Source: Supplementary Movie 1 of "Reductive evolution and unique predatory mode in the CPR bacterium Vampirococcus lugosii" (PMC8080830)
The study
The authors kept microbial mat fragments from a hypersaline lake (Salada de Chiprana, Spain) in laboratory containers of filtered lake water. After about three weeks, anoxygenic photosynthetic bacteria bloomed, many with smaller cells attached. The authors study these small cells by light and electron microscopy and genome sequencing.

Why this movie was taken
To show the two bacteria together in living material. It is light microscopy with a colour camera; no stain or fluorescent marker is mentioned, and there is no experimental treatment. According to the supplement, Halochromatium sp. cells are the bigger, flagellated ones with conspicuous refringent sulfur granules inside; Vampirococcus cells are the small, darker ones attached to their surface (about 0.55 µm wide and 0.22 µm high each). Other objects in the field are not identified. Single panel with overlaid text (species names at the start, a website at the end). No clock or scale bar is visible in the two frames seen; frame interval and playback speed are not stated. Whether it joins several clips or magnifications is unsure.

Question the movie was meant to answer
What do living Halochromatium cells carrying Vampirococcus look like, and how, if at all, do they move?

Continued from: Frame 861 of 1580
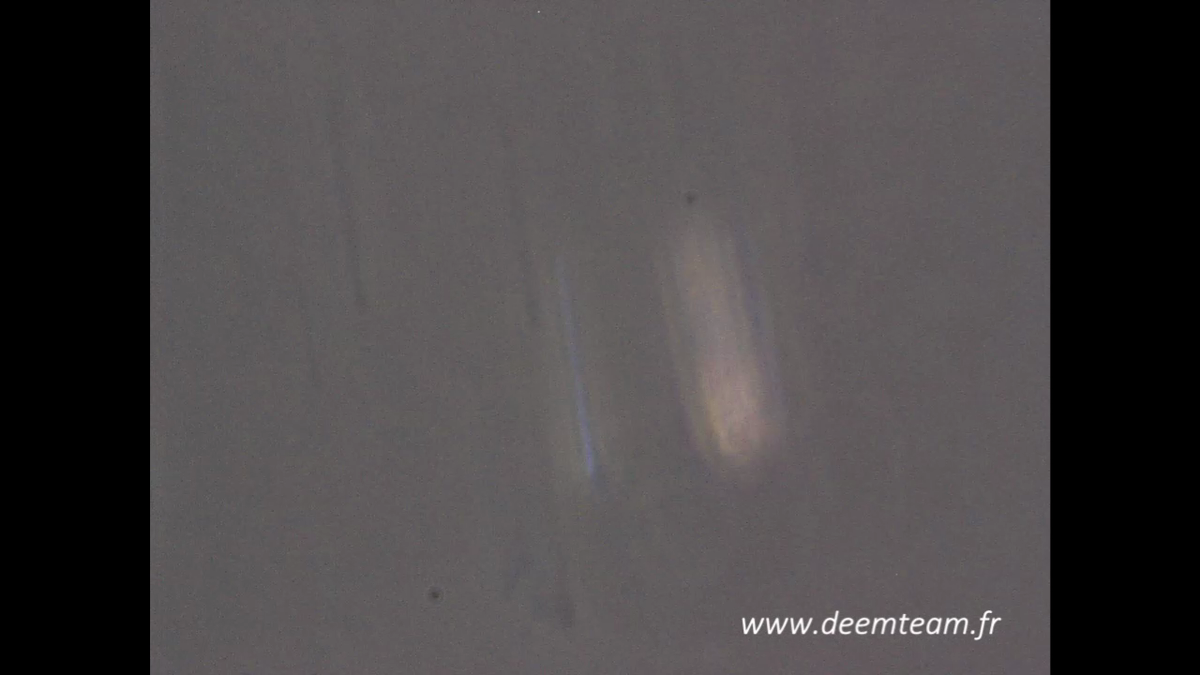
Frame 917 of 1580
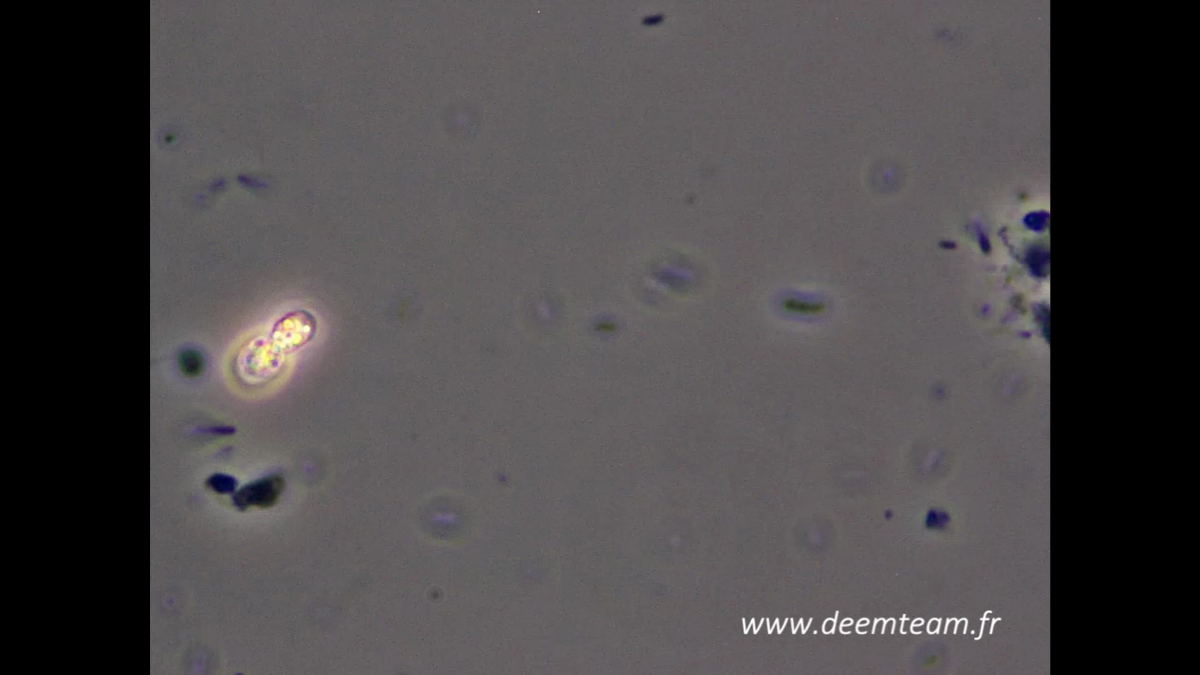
The infected host, probably Halochromatium, keeps swimming with its load of presumed Vampirococcus firmly attached. Once the stage movement ends, it advances roughly one body length from view to view, while neighbouring bacteria share only a slight common drift in another direction, so it is propelling itself. The dark body stays on one pole and generally leads. Midway, that pole swings sharply while the host moves largely sideways to its new axis, then travel resumes on a new heading. This suggests a turn or wobble, perhaps from a change in flagellar thrust; the tuft is not resolved. In sharper views the load looks elongated, supporting a stack or cluster over a single Vampirococcus. The host then blurs into a ring with a dark centre, probably tilting end-on while leaving the focal plane, not swelling.

The surroundings are then replaced. A two-lobed sulfur-laden cell there, probably in late division, has no clear polar load; a dark neighbour is separated by a gap. It is probably another individual, so neither detachment nor division was witnessed.

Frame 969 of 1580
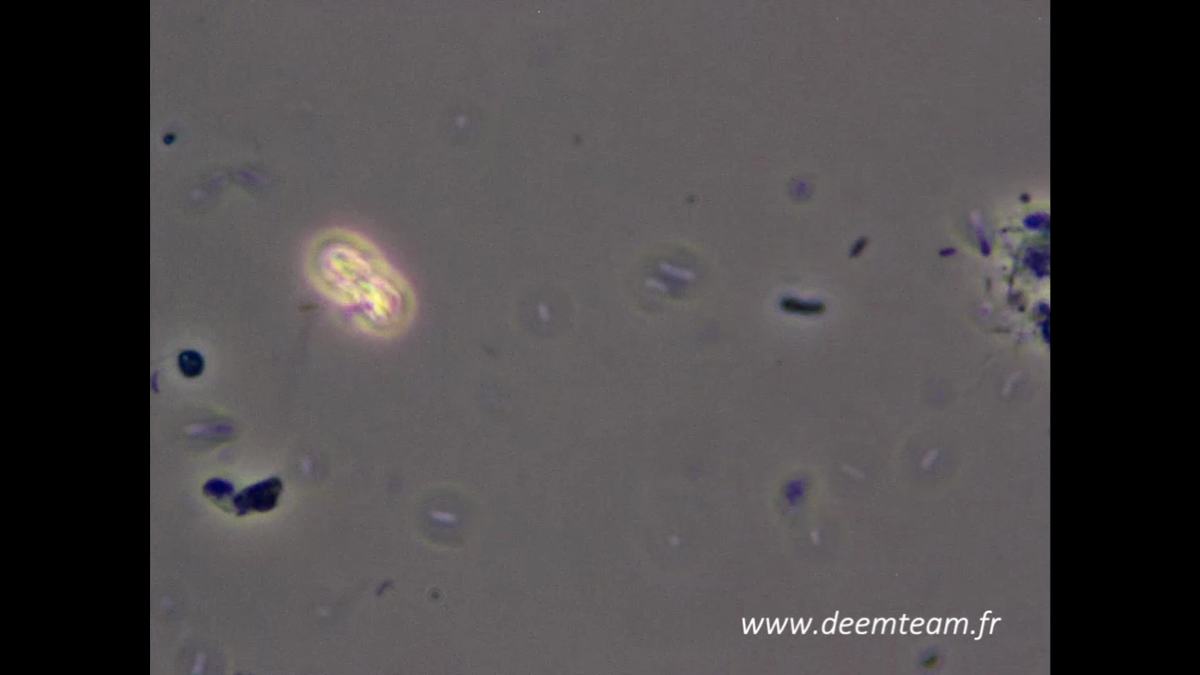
The two-lobed sulfur cell, probably a dividing Halochromatium, is motile but confined. It goes round a loop about one body length across, apparently more than once, while most nearby bacteria hold their places, so bulk flow cannot drive it. Its long axis stays roughly along the loop and the same flank seems to face inward. Flagellar thrust against a tether would produce this; circling near the glass is an alternative. Faint strands on the inner side may be flagella, but their attachment is unresolved.

I should correct my last note: this host probably does carry a Vampirococcus, at its waist rather than a pole. A small dark, rounded body recurs at the constriction on the inward flank, so a chance neighbour is unlikely. At the end it is not clearly resolved, so loss cannot be claimed.

The lobes remain joined, so separation was not seen. Their final broad, haloed outline is defocus, since several neighbours sharpen, not swelling or sulfur loss.

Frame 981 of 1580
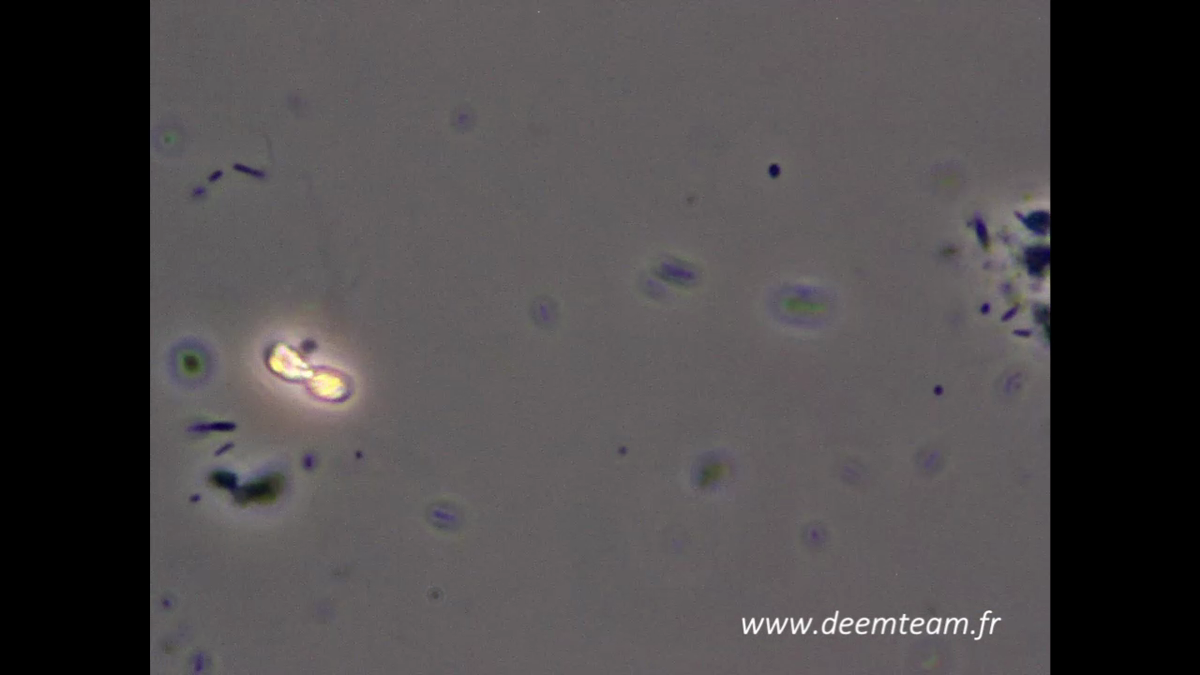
The joined Halochromatium lobes keep circling with the small dark cell firmly attached at their waist, which settles the possible loss left open in my last note. The host advances roughly along its long axis and turns the same way throughout. It makes its largest step last, swinging about a quarter turn while moving most of a body length, as nearby fixed cells hold their places. The dark body goes round with it, staying on the inward flank beside the leading lobe. A chance neighbour or a particle resting on the glass would not do this, so it is very probably an attached Vampirococcus. A steady flagellar push against a tether, or circling near a surface, still explains the path; no flagellum is clearly resolved on the host.

Refocusing restores two slim, sulfur-packed lobes joined by a narrow refringent bridge, confirming that the broad outline was defocus. The deep waist fits late division, but the sharper view alone cannot show that constriction progressed.

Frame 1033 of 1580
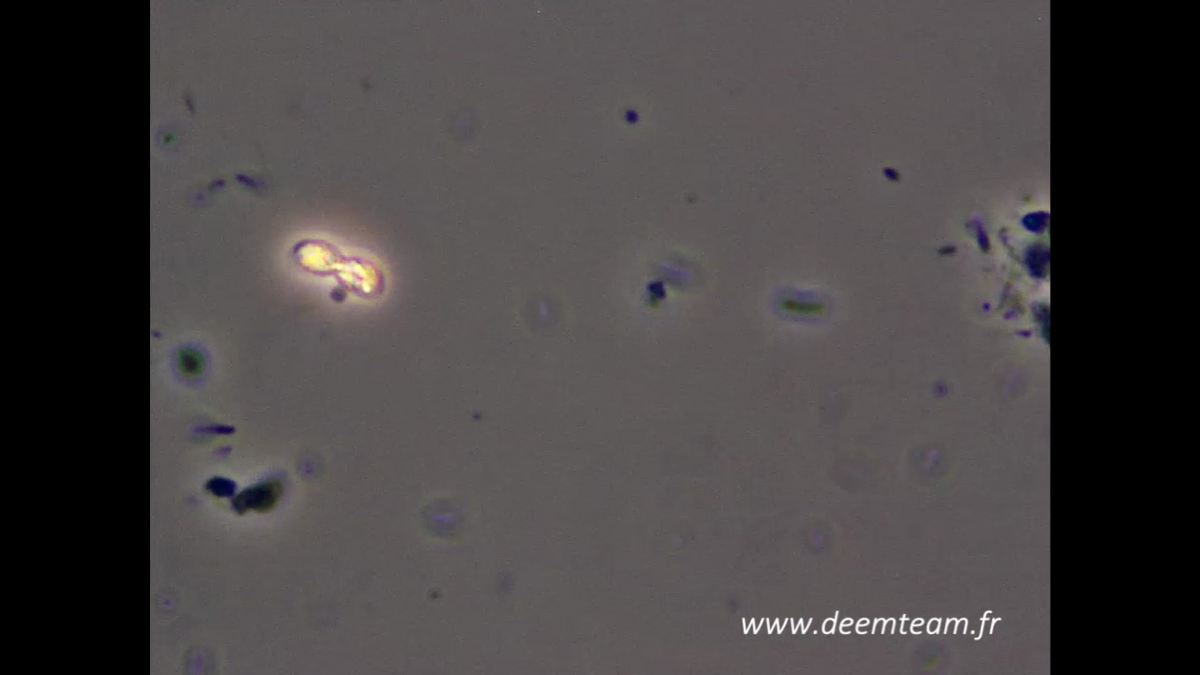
The joined Halochromatium lobes keep a steady flagellar push, but something holds them in place. They complete roughly one and a half circuits in the same direction, each loop about one body length across, and the loop's centre hardly moves. Meanwhile two free dark cells or particles drift together by about one and a half body lengths, so a slow current passes the host without carrying it off. This strengthens the case for a tether over free circling, although hydrodynamic trapping near the glass remains possible; no tether or flagellum is resolved.

The presumed Vampirococcus stays on the inward flank beside the leading lobe whenever it is clear, so the host apparently turns without rolling about its long axis. A freely swimming flagellated cell would normally roll against its flagella, so this also fits restraint. Its drag could bias turning toward that flank, but that is a guess.

Attachment survives repeated turning, and the lobes stay joined. The host's brief broad outline is refocusing, which sharpens bacteria at another depth.

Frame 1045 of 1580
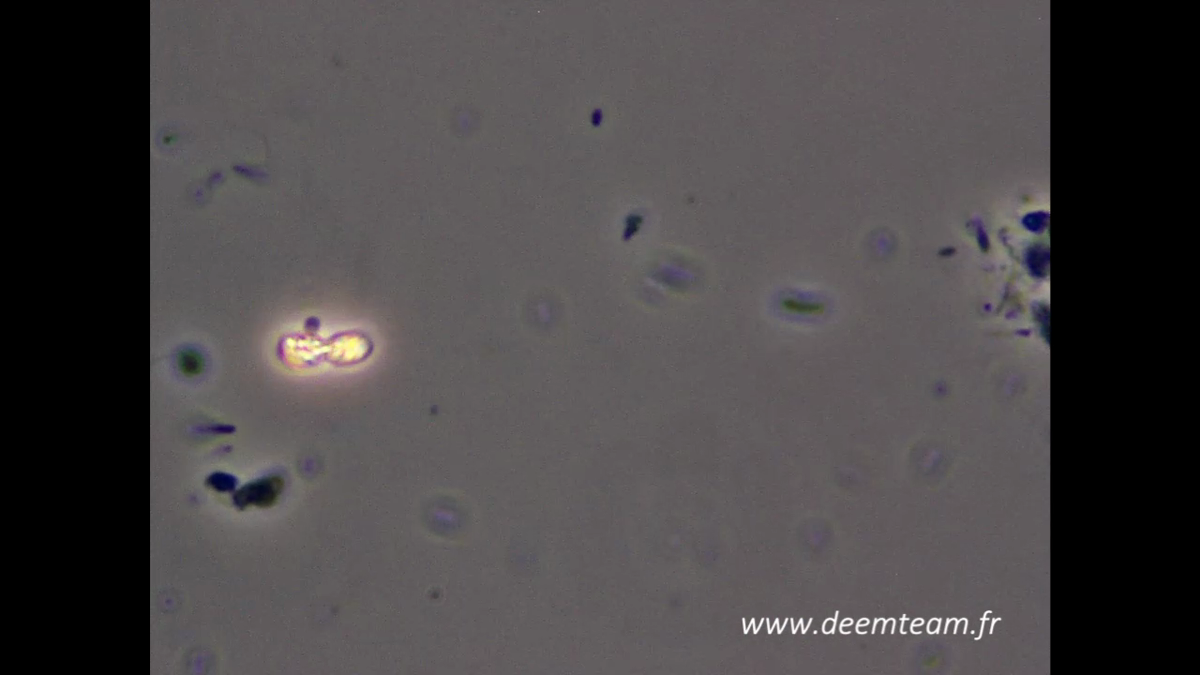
The joined Halochromatium lobes continue the same confined turn with their load still attached. They swing through a little under half a circuit, leading with the lobe that carries the dark body, while their centre follows an arc that fits the earlier loop of about one body length. The host and unconnected free particles all make their smallest step together midway, so that apparent hesitation probably comes from uneven movie timing, not a stopping flagellar motor. Two free bodies now move in nearly opposite directions and one leaves focus, so the slow current I described is not uniform and supports a tether less strongly. Circling near the glass remains possible.

The dark body keeps its place on the inward flank. In this sharp side view it is round, about as tall as it is wide, whereas a single Vampirococcus is flatter. It may be a short stack, although optical blur could exaggerate its height. The sulfur-filled bridge persists, so division has not visibly advanced.

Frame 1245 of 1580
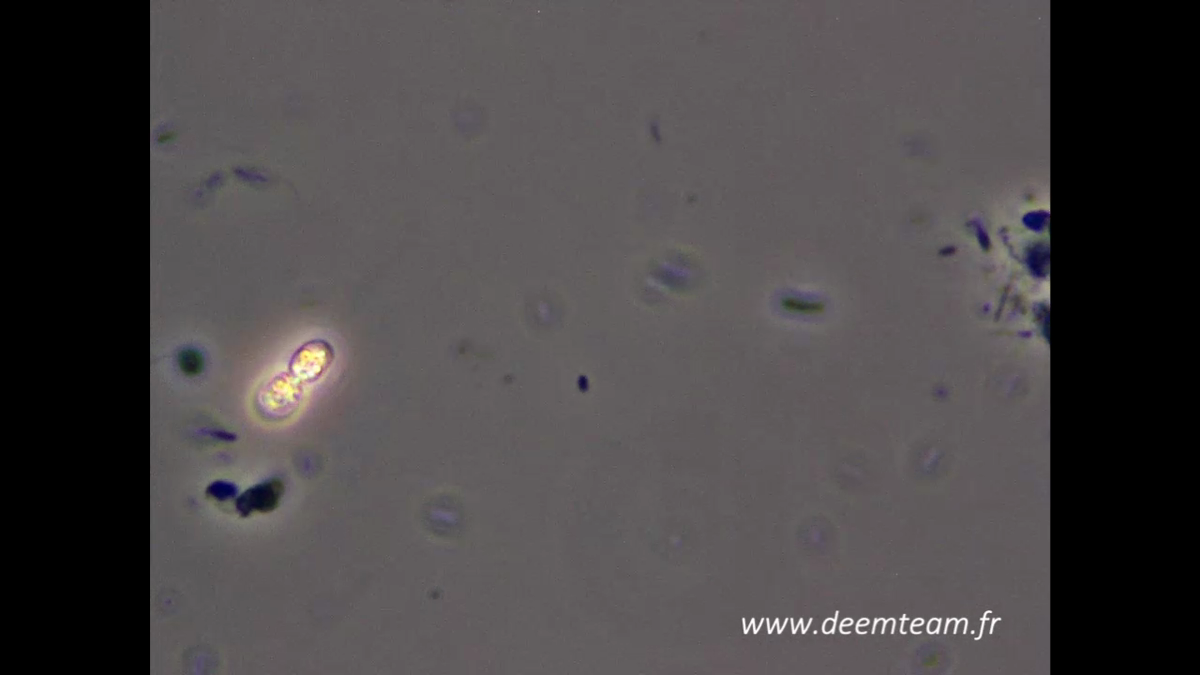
The joined Halochromatium lobes stay under power and held to the same patch: they make about four more circuits, mostly in the same sense as before, interrupted midway by a short backward run and again near the end. After the first reversal the lobe that used to lead follows. Their centre stays within a loop about one body length across while the fixed bacteria and the clump beside them hold their places. One lobe is often sharp while the other is haloed, so the host tilts its long axis out of the focal plane, beyond what refocusing alone would do. In some views a faint strand trails from the free end of the rear lobe, probably the flagellar tuft that pushes the pair.

The presumed Vampirococcus disappears during one tilt, then returns at the waist on the outward flank, still beside the leading lobe, and around the reversal it passes back to the other flank. A flat turn cannot produce that mirror image, so the host rolls about its axis. This weakens the restraint argument I built on a host that did not roll. Because circling continues in the same sense with the load on the outside, drag from the load does not set the direction. Prolonged confinement still favours a loose tether, though none is resolved.

The dark body is hidden again at the end, but its earlier return argues against detachment. The lobes remain joined, with no clear progress in division.

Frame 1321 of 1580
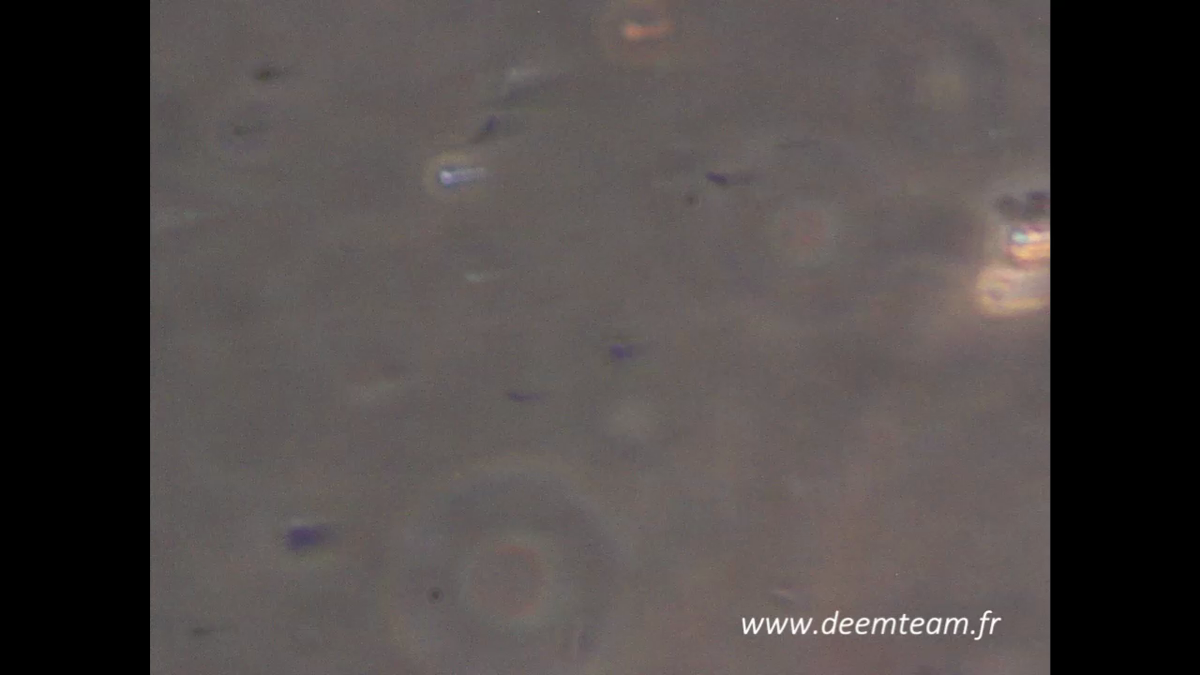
The joined Halochromatium lobes stop circling and only rock before they leave view. They swing through oblique, level and upright poses in the lower part of their old loop, then lie almost level and make only small steps, so forward thrust has weakened or points along the viewing axis. The neighbouring dark cells hold their places. One lobe is repeatedly haloed while the other is sharp, so the pair is still tilting through depth, and a loose tether remains the likely restraint.

The presumed Vampirococcus shows faintly below the waist, then, after about half a flat turn, above it. While the pair stays nearly level it then disappears and returns on the lower flank beside the same lobe. With no flat turn to move it, this is direct evidence that the host rolls about its long axis. It projects clearly at its last sighting, confirming that the earlier disappearance was not detachment. The lobes never separate.

The field is then replaced and smeared by a shared movement. Sulfur-rich bodies at its edge have dark rounded ones beside them, possibly another infected host, but attachment and swimming cannot yet be judged.

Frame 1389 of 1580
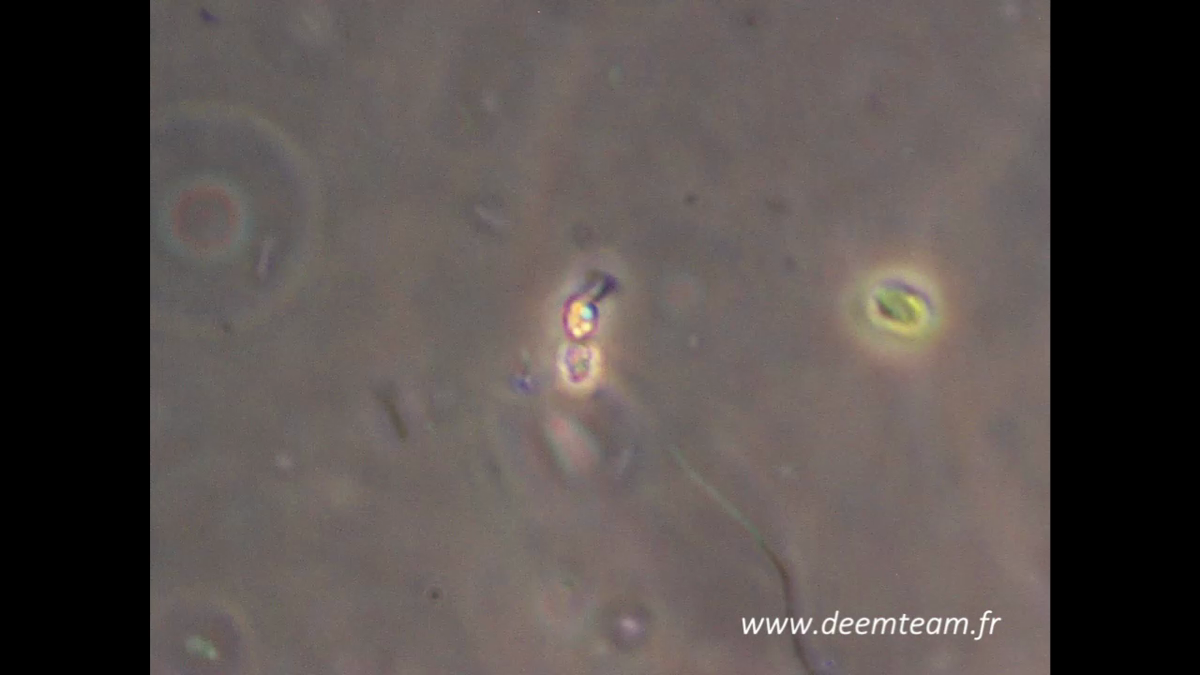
This newly entered host, a sulfur-packed pair of lobes and probably Halochromatium in late division, swims freely while carrying several Vampirococcus. This settles the doubt about attachment in my last note. Measured against neighbouring cells, it covers about three of its own lengths, with the largest step first and then roughly half a length per view, so it is propelling itself. It leads with its unloaded lobe and trails the load, opposite to the earlier infected swimmer. Load position therefore does not dictate heading. No flagellar tuft is resolved, so I cannot tell whether flagella share the loaded pole.

The load starts as one tapered body, then forks into two dark prongs whose side branch lies first on one flank and later on the other. Rolling during swimming explains this better than rearrangement of the attached cells. The elongated prongs are probably short stacks.

The leading lobe finally looks ringed and paler, probably from tilt or defocus rather than sulfur loss. The long filament nearby is not visibly joined to the host.

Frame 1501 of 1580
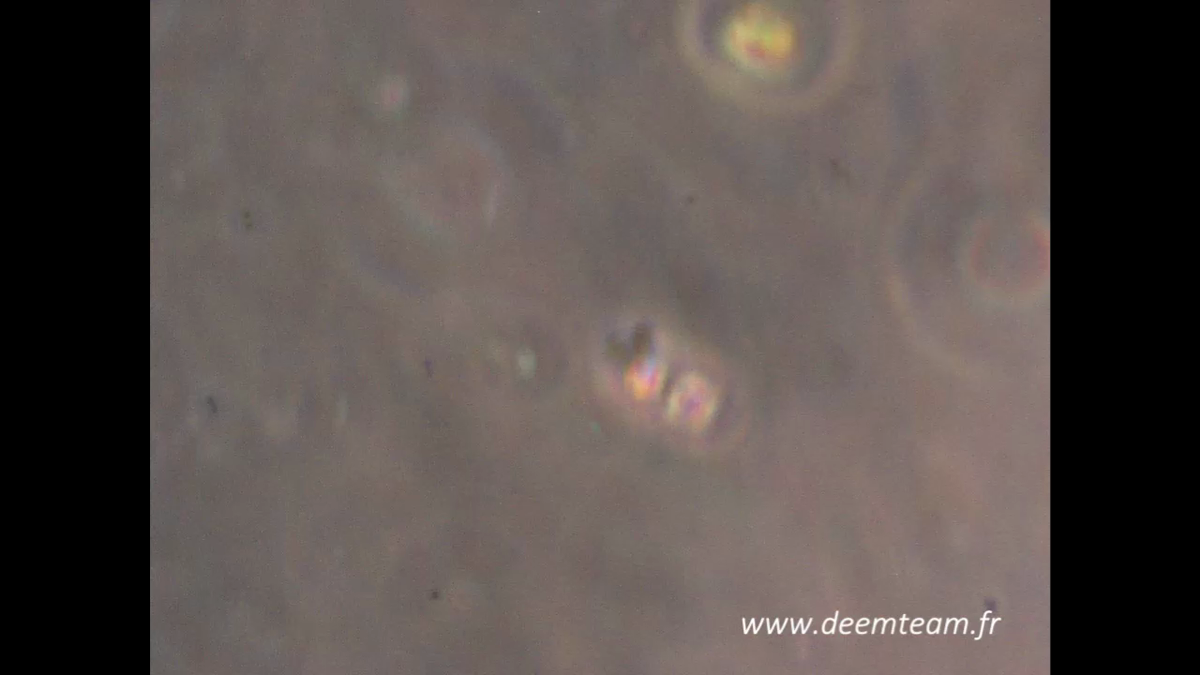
The infected host keeps swimming freely, now clearly through depth as well as across the field, and its Vampirococcus stay attached. Relative to an unrelated haloed cell, it covers about four of its own lengths. It moves slowly at first and more than twice as fast per view toward the end, while turning from a steep to an oblique heading. Midway the joined lobes blur into a large ring while that neighbour stays sharp. When the host is sharp again, the neighbour is haloed, so the microscope was refocused to follow a host that had changed depth. The small sideways steps in between probably reflect travel along the viewing axis, not a failing motor, and the ring was neither swelling nor lysis.

The unloaded lobe still leads. The trailing load appears as two rounded bodies, then a hook and finally a fork, which fits rolling stacks or clusters. The long filament stays with the neighbour as the host moves past, so it is not the host's flagellum. The lobes remain paired across a narrow gap, but separation is not shown.

